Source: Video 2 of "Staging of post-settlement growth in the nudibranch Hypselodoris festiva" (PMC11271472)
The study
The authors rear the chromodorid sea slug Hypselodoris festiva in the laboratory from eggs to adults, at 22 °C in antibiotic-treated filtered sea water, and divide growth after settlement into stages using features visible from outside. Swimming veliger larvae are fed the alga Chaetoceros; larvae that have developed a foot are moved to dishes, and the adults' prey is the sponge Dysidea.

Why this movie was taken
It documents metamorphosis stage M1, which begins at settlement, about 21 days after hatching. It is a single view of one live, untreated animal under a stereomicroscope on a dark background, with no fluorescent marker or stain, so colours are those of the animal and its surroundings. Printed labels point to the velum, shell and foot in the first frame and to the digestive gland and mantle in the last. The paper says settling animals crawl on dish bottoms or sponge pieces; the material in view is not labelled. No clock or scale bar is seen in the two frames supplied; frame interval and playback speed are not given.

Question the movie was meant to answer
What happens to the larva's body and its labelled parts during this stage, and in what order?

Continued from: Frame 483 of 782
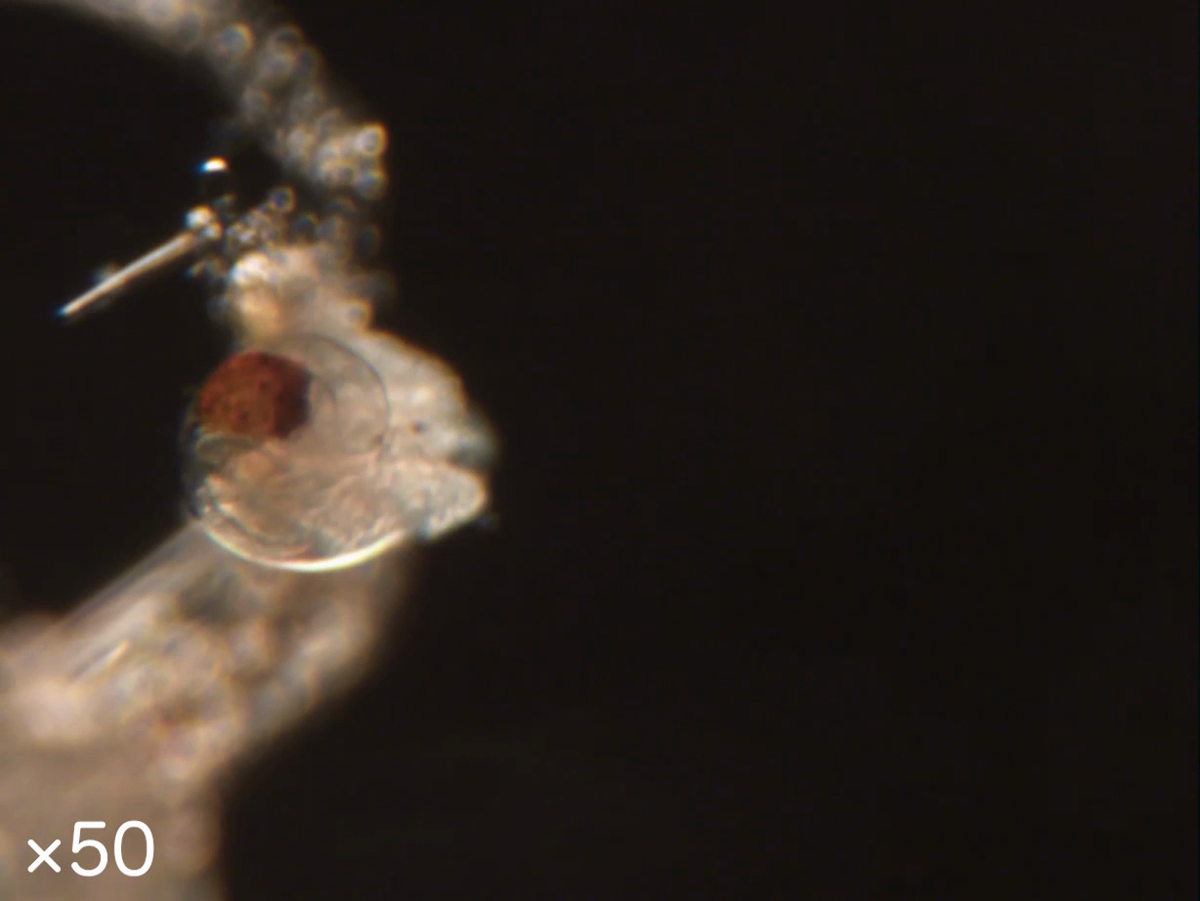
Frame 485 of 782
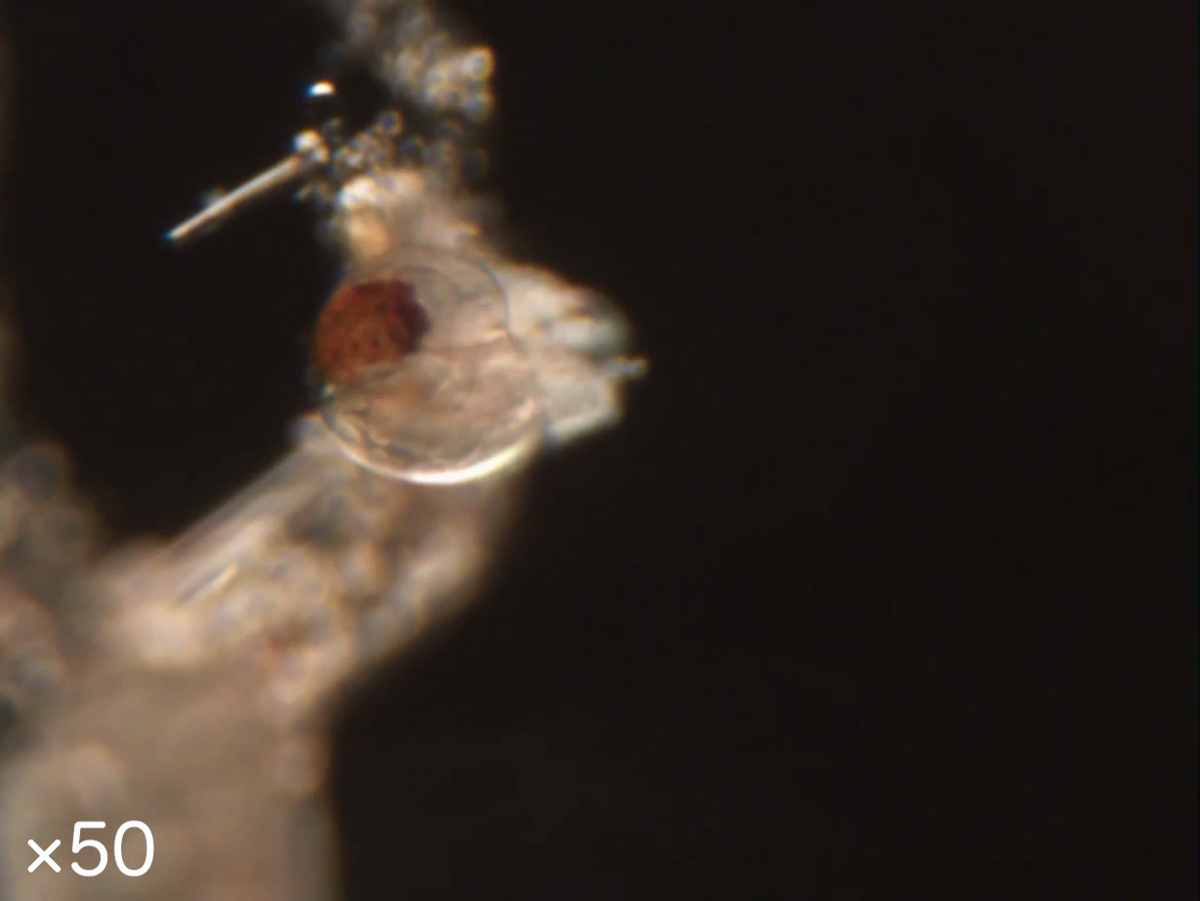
The larva holds its place on the strand and works its exposed head and foot while its viscera stay in the shell. The field was recentred, but shell and gland keep nearly the same position relative to the rod and strand, so this is bending and squeezing of the body rather than crawling. The two pale lobes change outline and the presumed eye is lost from view, probably because the head rolled or contracted.

Inside the shell, the digestive gland's straight edge becomes scalloped, and pale, folded tissue partly fills the clear pocket beneath it. Body-wall contraction probably pushes fluid and soft viscera about, so clear space here can open and close without lasting withdrawal. A fine line now runs from near the gland toward the shell opening; it may be a mantle fold or a retractor-muscle strand.

A small pale tag projects between the lobes. It could be a remnant of velar tissue or clinging debris. The shell is not yet shed.

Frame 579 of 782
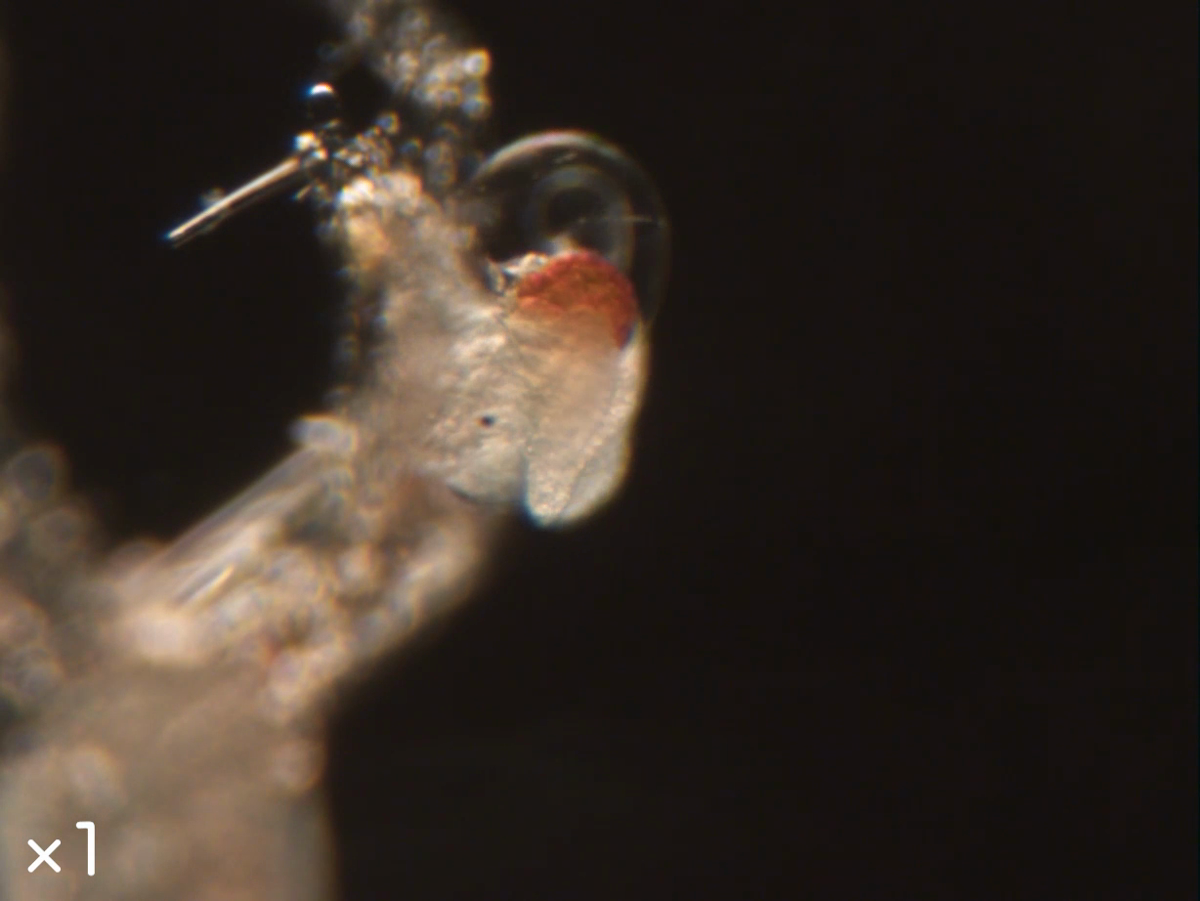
The larva now pulls its viscera away from the shell and pushes a broad flap of body out through the opening, while the shell still covers the gland. At ×50 it rocks the shell to and fro on its foothold, and a smooth-edged flap with bright granules along its margin swells out beside the opening, folds back and spreads again. Its thin edge and its place beside the digestive gland make it more likely mantle than foot. Mantle spread would then begin before the shell is off. Ragged bits cling to the head edge until a last clump comes away and the edge turns smooth; they could be the end of the velum, or debris.

The gland draws away from the shell's dome during the rocking, so much of the chamber is already empty when playback slows to ×1. The gland then slides on by about half its own width while the shell moves much less, so this is real withdrawal, although a slight turn may add to it. Muscle contraction and fluid pressure probably draw it out after its attachments let go. The flap narrows as it turns edge-on, and the lobe beside the strand carries the presumed eye. Fine lines and rings remain in the vacated space, so some earlier "tethers" were probably shell features, though a leftover strand is possible.

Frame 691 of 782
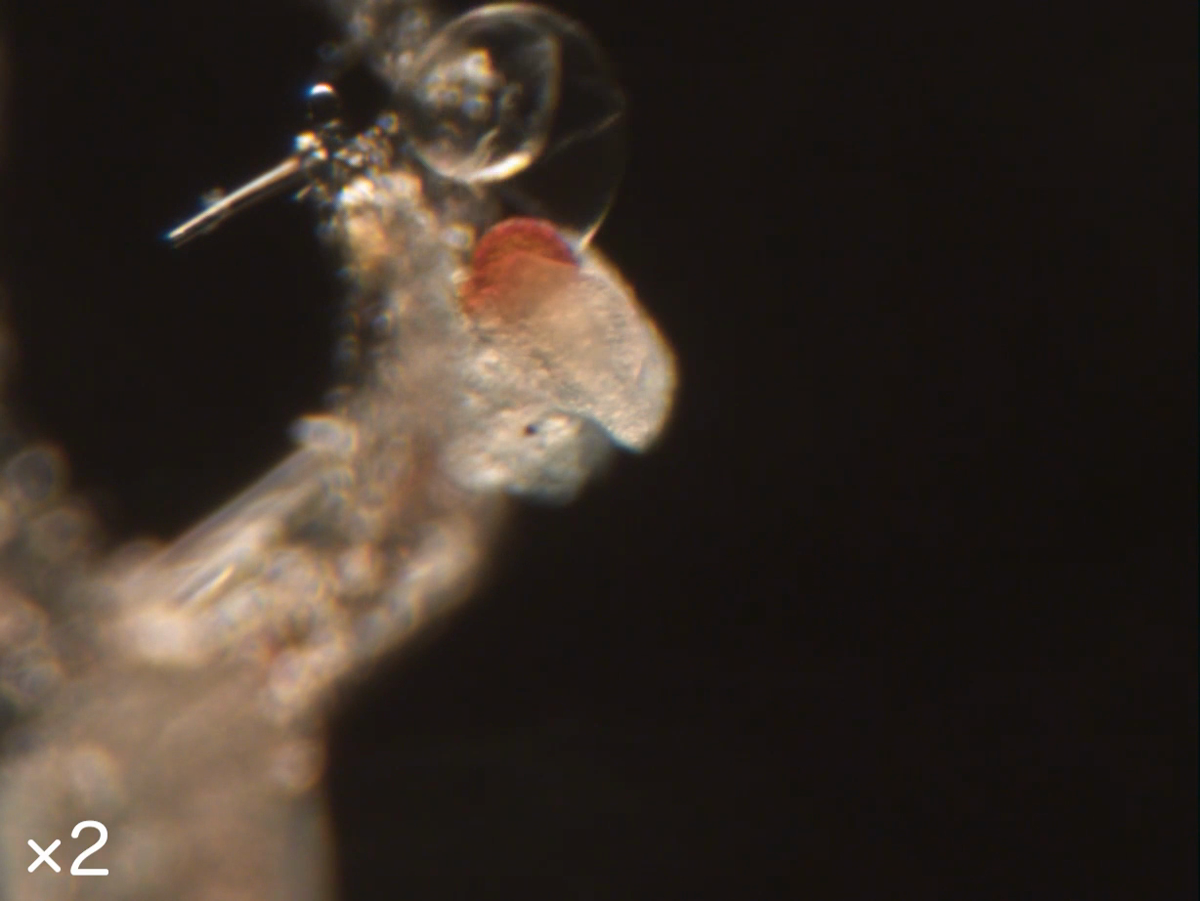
The animal now comes free of its larval shell, leaving its viscera with no hard cover. The shell hardly moves at first, then slides quickly toward the strand tip and slows again before the movie holds for the authors' label, which says it is cast off. The whole body tips the same way, carrying the digestive gland about half its own width, but the shell outruns it, and the gland, capping the body's rear, ends outside.

Release is not quite complete. Beside the gland, tissue on the animal's back is drawn into a small bright peak that meets the shell's rim and lengthens as the shell moves off. That looks like a last adhesion under tension, not simple contact. A knotted strand is also drawn out between the gland's other side and the shell; it may be retractor-muscle remnant, mantle or loose debris. In the nudibranch *Aeolidiella*, the larval retractor is anchored on the inner rear wall of the shell and degenerates at metamorphosis (PMC2822759).

The outer flap swings away from the strand and overhangs the head bearing the presumed eye, running back to the gland as mantle should. Body-wall contraction against a held surface probably levers the shell away. Shell loss therefore follows visceral separation and operculum loss, and most or all of velar shedding.

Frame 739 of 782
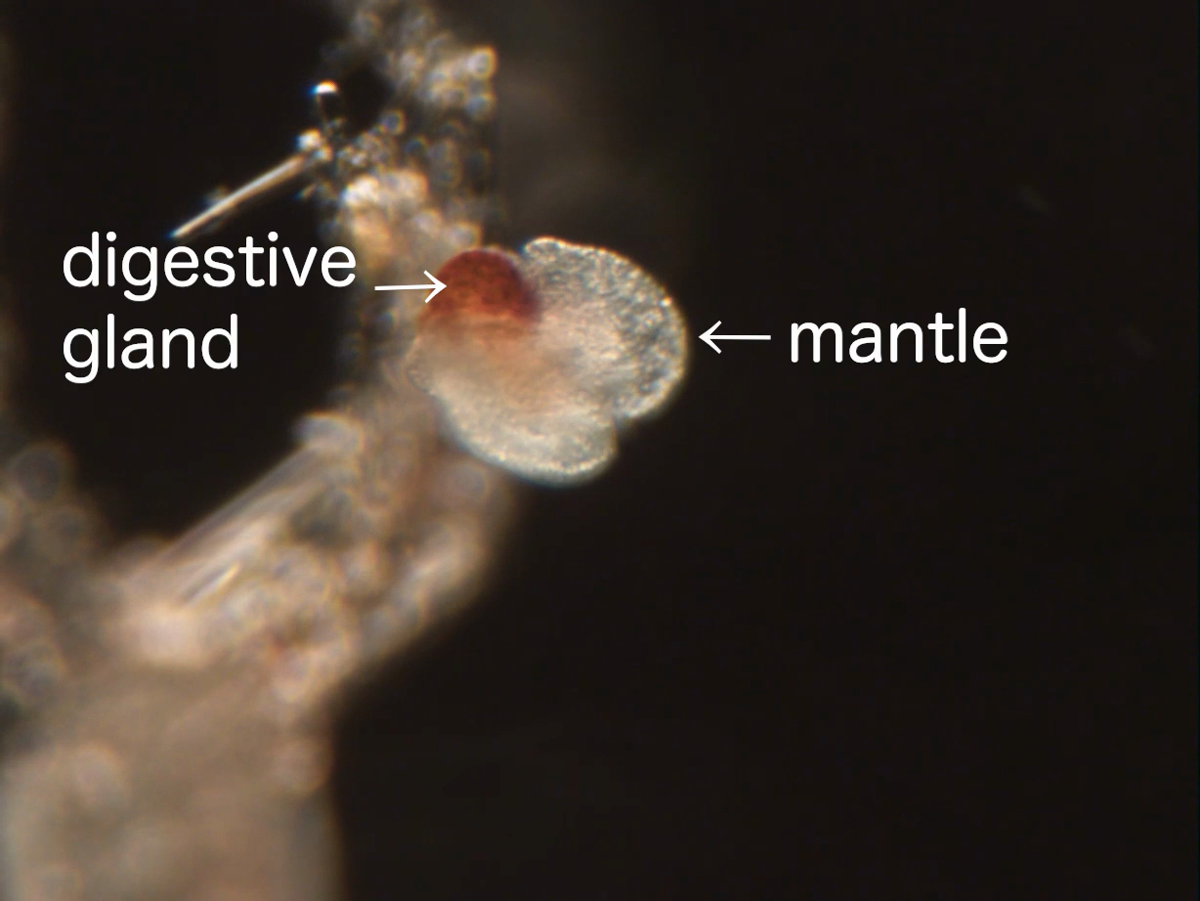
The animal, now free of its shell, spreads its mantle outward as the juvenile's new outer covering. The last point of adhesion parts almost as soon as playback resumes: the tissue peak on the back flattens, and the shell becomes a faint blur beyond the focal plane while the strand stays sharp, so nothing visible tethers it any longer. The authors' label names the outer lobe as mantle. It steadily rounds and flares beside the digestive gland, its granular surface coming into view, while a second smooth-edged fold, probably continuous mantle, comes to cover the head until the eye spot disappears.

At ×2 this probably takes seconds to tens of seconds, too fast for growth. Existing tissue is more likely unfolding, driven by body-wall muscle and fluid pressure. The same lobe had already spread and narrowed while the shell was still on, so shell loss does not start the unfolding; it may only let the mantle stay open over the back. The body also turns, which exaggerates the spread and could itself hide the eye. The gland remains uncovered at the rear, so the mantle does not yet enclose the whole back.

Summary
A settled *Hypselodoris festiva* larva discards its swimming and protective organs while its foot and muscles keep working. Elapsed times are unknown because playback varies from ×1 to ×50 and stops for labels, so frames give the order only. At frame 1 the foot grips a fibrous strand, ciliary tufts project from the velum and the shell covers the digestive gland. Two velar clumps are free by frame 67 and then drift around the body; more pieces leave around frames 273–281, and a last clump, possibly velar, at about 513. The animal meanwhile bends, turns and crawls down the strand, carrying its shell. Space between viscera and shell appears by frames 227–257 and is labelled at 349. The operculum emerges from behind the shell at about frame 425 and drifts away. Head and foot tissue work outside the shell at 483–485. From about 493 to 579 the viscera withdraw from the shell's dome while a mantle-like flap spreads and folds at the opening. The shell slides off between about 593 and 659, and its last adhesion parts just after 691. By 739 the mantle flares beside the still-exposed gland. Muscle contraction and fluid pressure probably drive the withdrawal and unfolding, after tissue attachments loosen.

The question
The movie answers partly, and clearly for the main order in this one animal: velar shedding starts first (by frame 67), then viscera separate from the shell (labelled at 349), the operculum is lost (about 425), the viscera withdraw and the mantle begins to protrude (from about 493), the shell is cast off (by 693) and the mantle spreads over the back (739). The foot persists, apparently as the crawling organ, and the digestive gland passes intact from shell to exposed body. The steps overlap: velar pieces still leave after the visceral gap appears, and the mantle flares before the shell is gone. The break that frees the operculum is hidden behind the shell, the start of visceral separation depends on viewing angle, and durations and variation between animals remain unknown.

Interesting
Velar tissue leaves in separate bursts. This could mean that small groups of ciliated cells lose their junctions at different times. I am fairly sure of the piecemeal loss, but not of its cause, and the latest fragments may be debris. Staining for junctions, cilia and cell death in larvae fixed during shedding would test it.

The shell seems to stay joined to the animal's back at one point until the end: tissue beside the gland is pulled into a peak that lengthens and then lets go (frames 609–693). This could be the last patch of mantle or muscle attachment. I am fairly confident of the tension, but not of the tissue. Staining muscle and shell-forming epithelium in animals fixed at this point would identify it, and a muscle relaxant such as magnesium chloride would show whether contraction is needed to break it.

The mantle-like lobe spreads and folds while the shell is still on (frames 505–551), then broadens again after release at only ×2 playback (691–739). This suggests preformed, folded tissue that muscle and fluid pressure can open and close. I am fairly confident that growth is too slow, though turning exaggerates the spread and the lobe is labelled only at the end. Sections before and after shell loss, with cell counts and labelling of dividing cells, would separate unfolding from growth.

